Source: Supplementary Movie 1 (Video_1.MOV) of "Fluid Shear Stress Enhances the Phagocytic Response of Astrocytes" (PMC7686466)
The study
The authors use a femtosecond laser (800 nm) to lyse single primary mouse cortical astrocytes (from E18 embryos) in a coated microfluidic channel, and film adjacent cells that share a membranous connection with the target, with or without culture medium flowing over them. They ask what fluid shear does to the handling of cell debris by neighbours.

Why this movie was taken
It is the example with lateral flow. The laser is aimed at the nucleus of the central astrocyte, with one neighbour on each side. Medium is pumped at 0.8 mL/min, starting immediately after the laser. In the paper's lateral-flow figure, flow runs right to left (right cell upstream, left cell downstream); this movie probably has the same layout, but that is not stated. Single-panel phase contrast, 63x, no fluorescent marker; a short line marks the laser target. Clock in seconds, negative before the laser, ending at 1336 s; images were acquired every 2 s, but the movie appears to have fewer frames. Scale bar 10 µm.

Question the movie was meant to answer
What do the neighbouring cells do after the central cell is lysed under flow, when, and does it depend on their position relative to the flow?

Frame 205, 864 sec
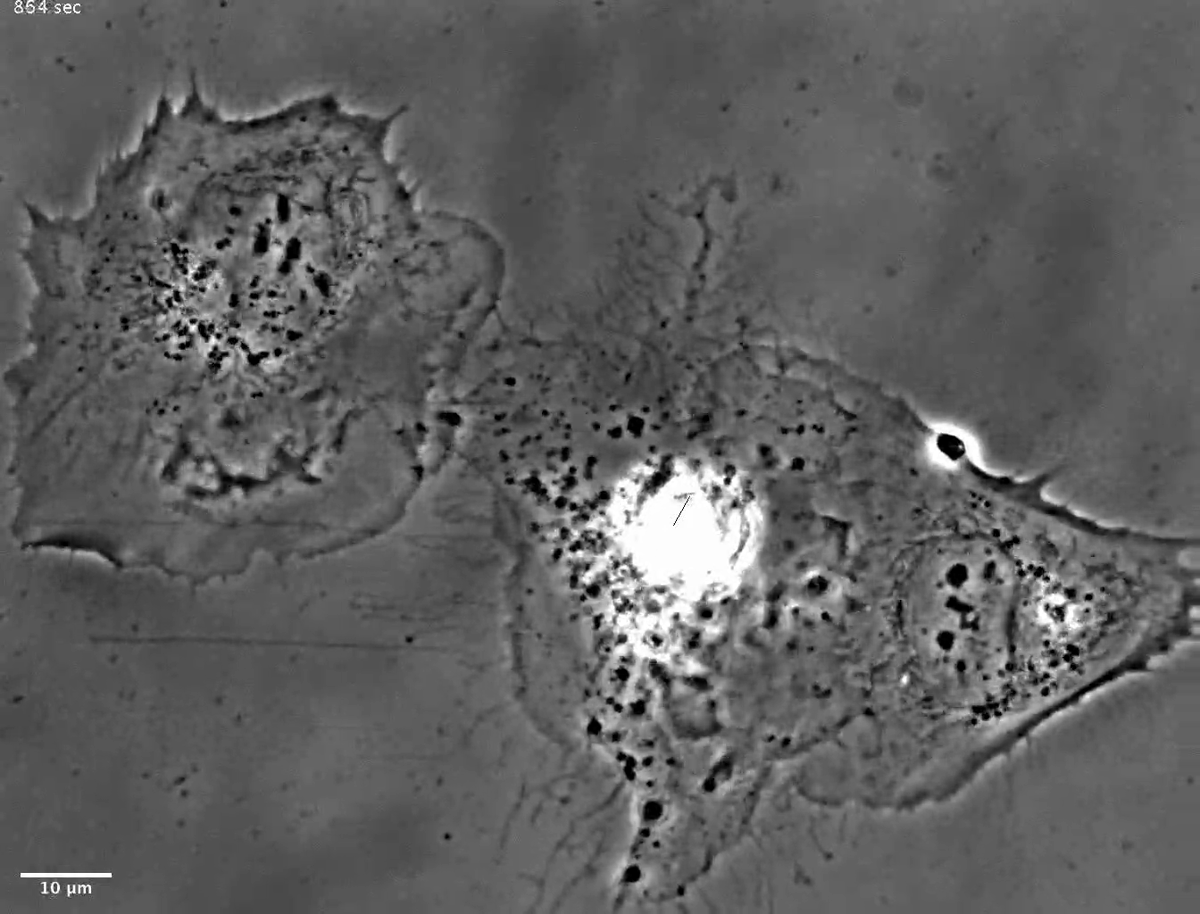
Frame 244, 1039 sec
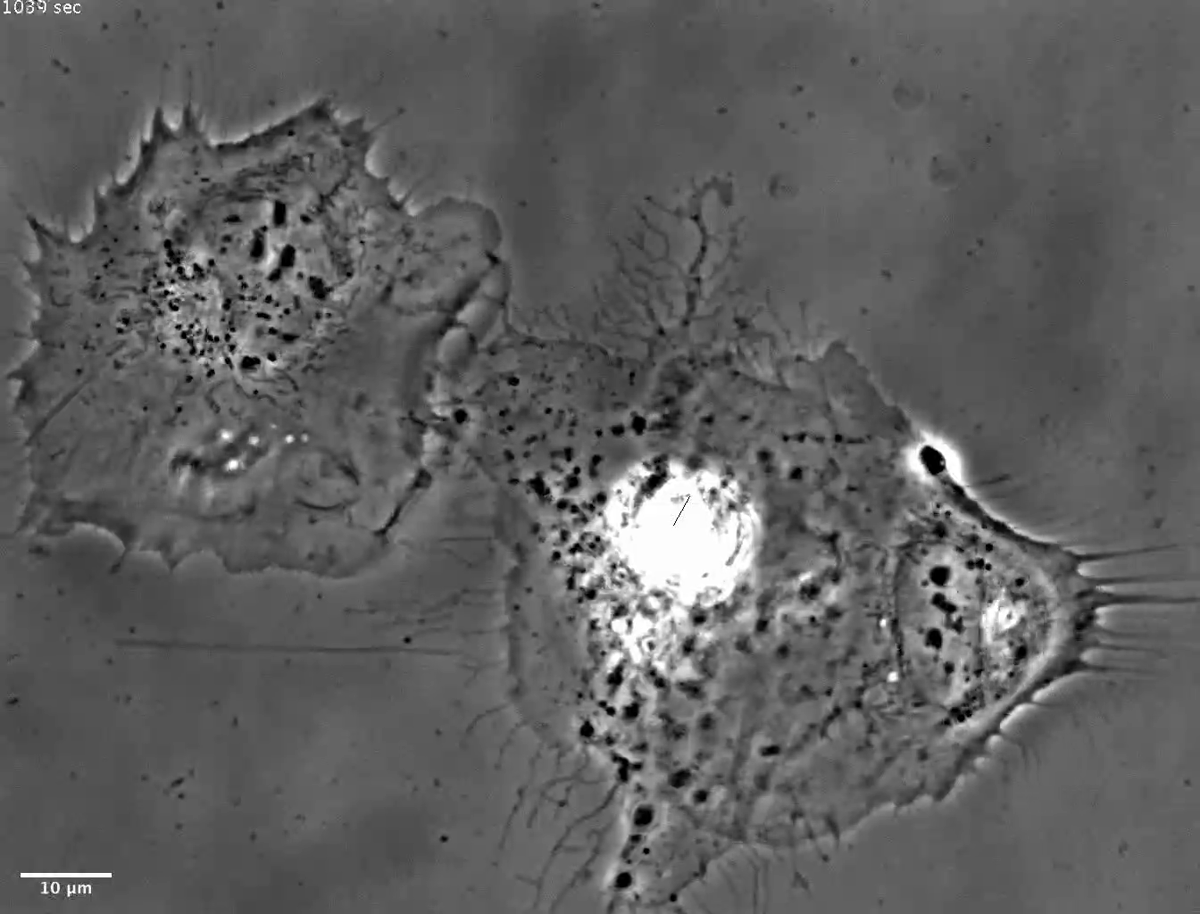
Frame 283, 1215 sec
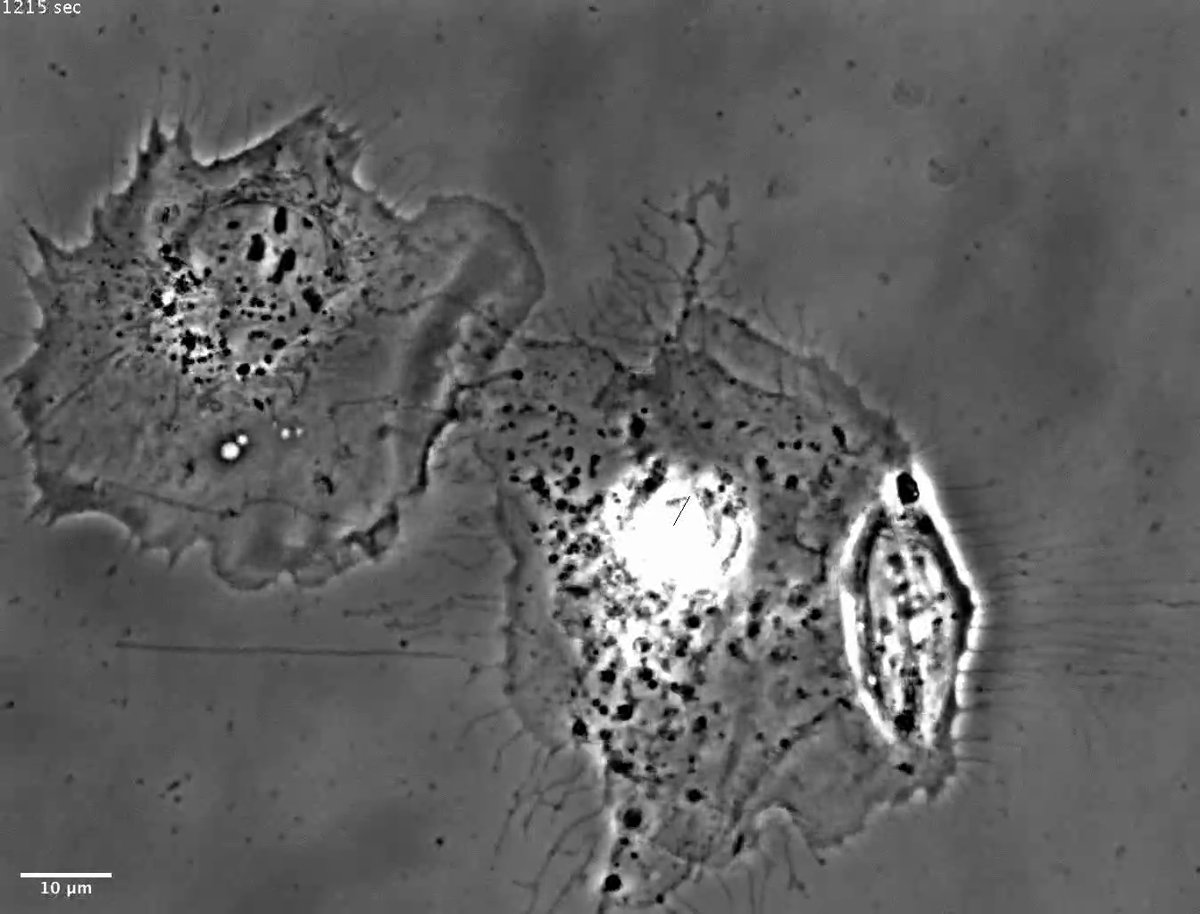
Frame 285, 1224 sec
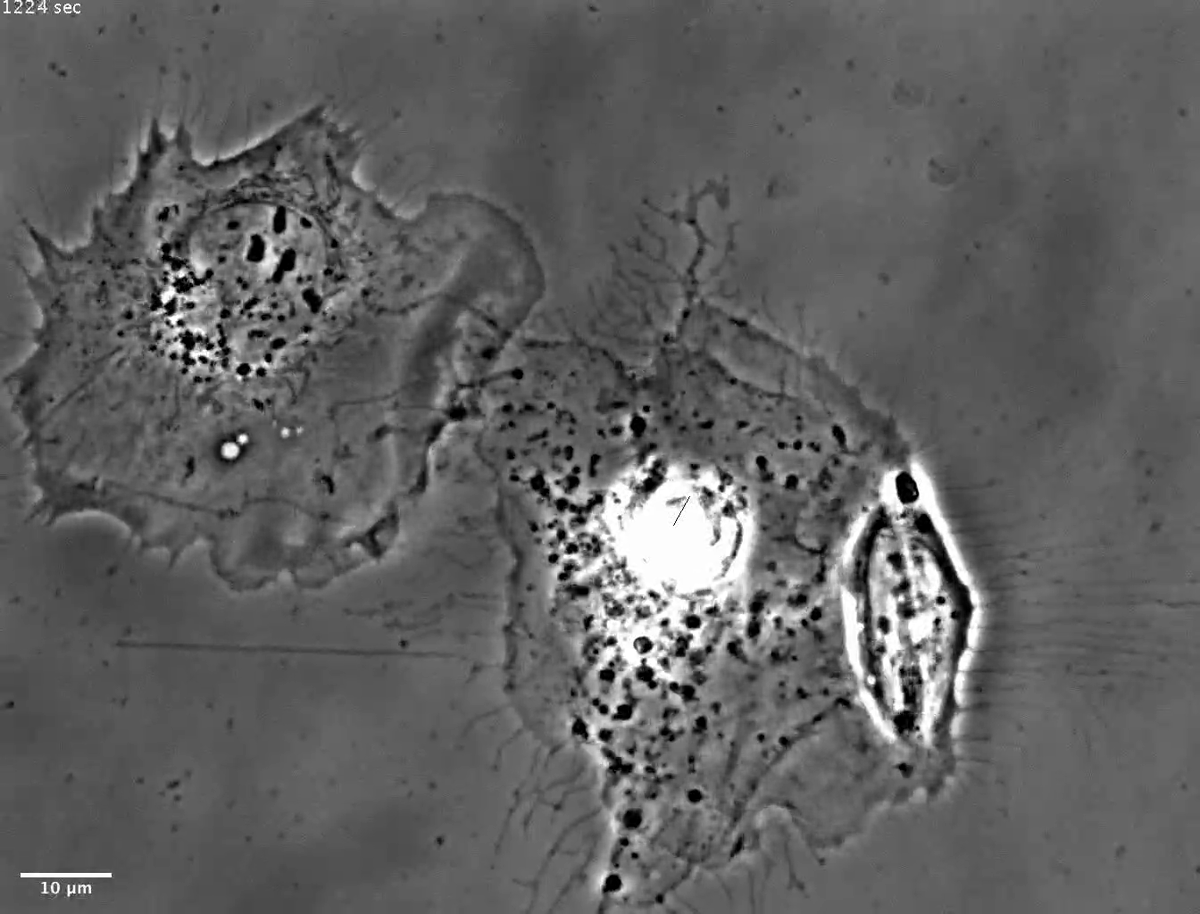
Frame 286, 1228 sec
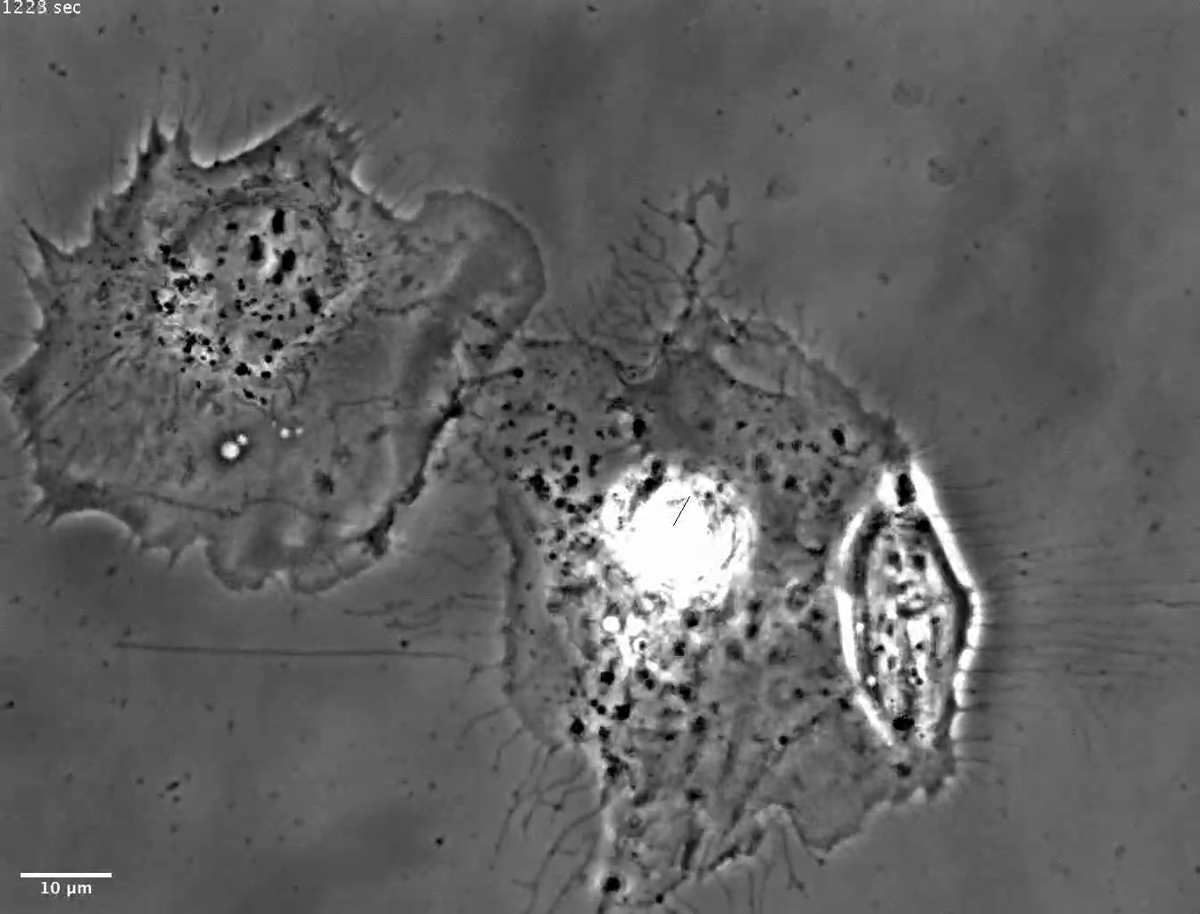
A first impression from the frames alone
Upstream neighbour's rear fails by slow creep followed by a snap, and the body becomes a spindle across the flow while the front stays spread. Seen: the rear margin narrows to a taut, fibre-tethered cusp by 1017-1039 s. By about 1057 s the nucleus-containing body is a thick, strongly haloed spindle lying across the flow axis, with many straight fibres left upstream. The thin front over or under the carcass does not collapse. Known: peeling adhesions transfer load to those that remain, so creep followed by rapid release is expected under tension. Inference: the front is anchored to the carcass or floor strongly enough to bear the recoil, so holding the carcass may create the tug that tears the rear free. Peeling of the upstream edge by shear would add to this. The downstream cell's far side withdraws smoothly instead, so the two rears fail differently.

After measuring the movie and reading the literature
One astrocyte's tail lets go, front holds
In one astrocyte filmed under flow after it spread over a killed neighbour, the tail withdrew slowly, then faster, then let go within about 20 seconds, so the cell body bunched into a thick spindle while the thin front stayed spread; what triggered it was not tested.

What cannot be decided comes first. The cause of this event is untested: the material has one upstream cell, one release, no cell without flow, no unlysed cell under flow, and no marker for contraction or adhesion.

What is seen is clear. After the central astrocyte was killed, its upstream neighbour turned and spread over the carcass. Its rear bundle moved at 0.01-0.03 µm/s from 792 to 999 s, sped up to 0.16 µm/s by 1039 s, ran at about 0.4 µm/s until 1057 s, and then stopped. 'Creep then snap' is fair, but the change is better described as progressive acceleration, with the fast part lasting about 20 s; the fits only weakly separate these. A nucleolus moved about 3.9 µm with it, the body became brightly haloed, and fibres to the floor appear to have parted. The thin front stayed spread. Floor debris shifted half a pixel, so drift does not explain it.

The first reader proposed that gripping the carcass tore the rear free. Then the carcass should spring back on release. Granules under the front did move that way, by 0.09 µm, but 7 of 24 other equal intervals moved as much, so this is within background. The method recovered a planted 2 px shift, and would have seen a jump above roughly 0.14 µm. A stuck-down carcass would hide the effect, so the idea is weakened, not refuted. The rear had also begun withdrawing while the front was only ruffling at the carcass edge, which suggests that retraction belongs to the cell's reversal. Flow acts in the right direction, but the authors' 0.025 Pa is tens of piconewtons per cell by my estimate: a possible bias, an unlikely cause. The contrast between upstream and downstream rears is one cell each and cannot be judged.

The paper prints this cell before and after, in Figure 1E and 1F; by 35 min it is flat again, so it did not die. The text mentions extensive shape change but not the release, and Figures 3 and 4 and the supplementary figures do not measure it.

Abrupt tail release is well known, loading then recoil has been filmed in fibre matrices, and a critical tail stress has been modelled. Only the setting and this one time course are new. Lysed neighbours without flow, and unlysed cells with it, would decide the cause.

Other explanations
1. HOLDING THE CARCASS CREATES THE TUG (first reader). About 15% as a necessary cause. A front tug predicts that carcass granules spring left when the rear lets go. Test over frames 244-248: granules under the front moved -0.79 px relative to the floor (0.09 µm), those farther left -0.37 px. Both have the predicted sign, which is for the rival. But among 24 other 4-frame steps, 7 were at least as negative under the front and 2 farther left (SD 0.64 and 0.42 px), so it is not distinguishable from ongoing drift. A planted 2 px shift was recovered exactly, so a jump above roughly 1.3 px (0.14 µm) would have been seen; a smaller one, or a carcass glued down, would not. Rear withdrawal also began before the front covered the carcass.
2. SHEAR PEELS THE UPSTREAM EDGE. About 25% as a contributor, under 5% as sole cause (not exclusive with the others). For: flow is right to left (Figure 1A), in the direction of release. Against: modelled shear is 0.025 Pa; on my assumed 2000 µm2 this is about 50 pN, small beside nanonewton traction (established knowledge). Pump timing after the start is not recorded, so a pump pulse cannot be excluded.
3. DEATH OR GENERAL ROUNDING. Under 3%. The front stays and Figure 1F shows respreading, although the movie itself ends with the body still haloed.
4. FOCUS, SPLICE OR STAGE ARTEFACT. Under 1%.
5. UPSTREAM AND DOWNSTREAM REARS FAIL DIFFERENTLY. Cannot tell: 1 cell each. The downstream left margin moves only about 4-5 µm in view (by eye), leaves spikes and fibres and starts partly outside the field; it may simply not have reached release.

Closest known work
NEAREST: PMC6414652 (opened at matching passages): contractile cells stay stagnant, then trailing-edge adhesion failure gives sudden recoil and rapid forward translation, leaving actin/paxillin puncta; requires contractility. Same: slow loading, abrupt rear failure, body thrown forward, remnants left. Differs: deformable fibre matrix that itself recoils, other cells, no flow or carcass.
PMC10881163 (opened at matching passages): fibroblasts show irregular, abrupt retractions of a narrow trailing edge; mesenchymal tail retraction appears abrupt and often passive through release of adhesions. Same kind of event, no flow.
PMC3523968 (opened at matching passages): model in which tail stress reaches a critical value with the front fixed, then the tail releases. Theory only.
PMC5927416 (opened at matching passages): same group, no flow; an astrocyte retracts its old leading edge and migrates to the lysed cell. Same reversal; no match for snap, spindle, trailing edge or rear.
PMC7481337 (opened at matching passages): trailing edge slowly moves away from the lysed region with a slight calcium rise.
LEFT AS NEW: only the setting (an astrocyte spread over a lysed neighbour, under flow) and the time course in 1 cell.

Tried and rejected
Carcass recoil as evidence of a front tug: right sign but within background, 7 of 24 other steps as large; planted 2 px shift recovered. My earlier shorter-interval figure (-0.43 px, frames 246-248) was small partly because the interval was short; the 244-248 figure replaces it. Two rear trackers that locked on to the wrong feature, with their fits; a texture mask that followed fibres. Death and focus shift as causes. Searches for shear-driven rear peeling and nuclear movement on tail detachment gave nothing closer.

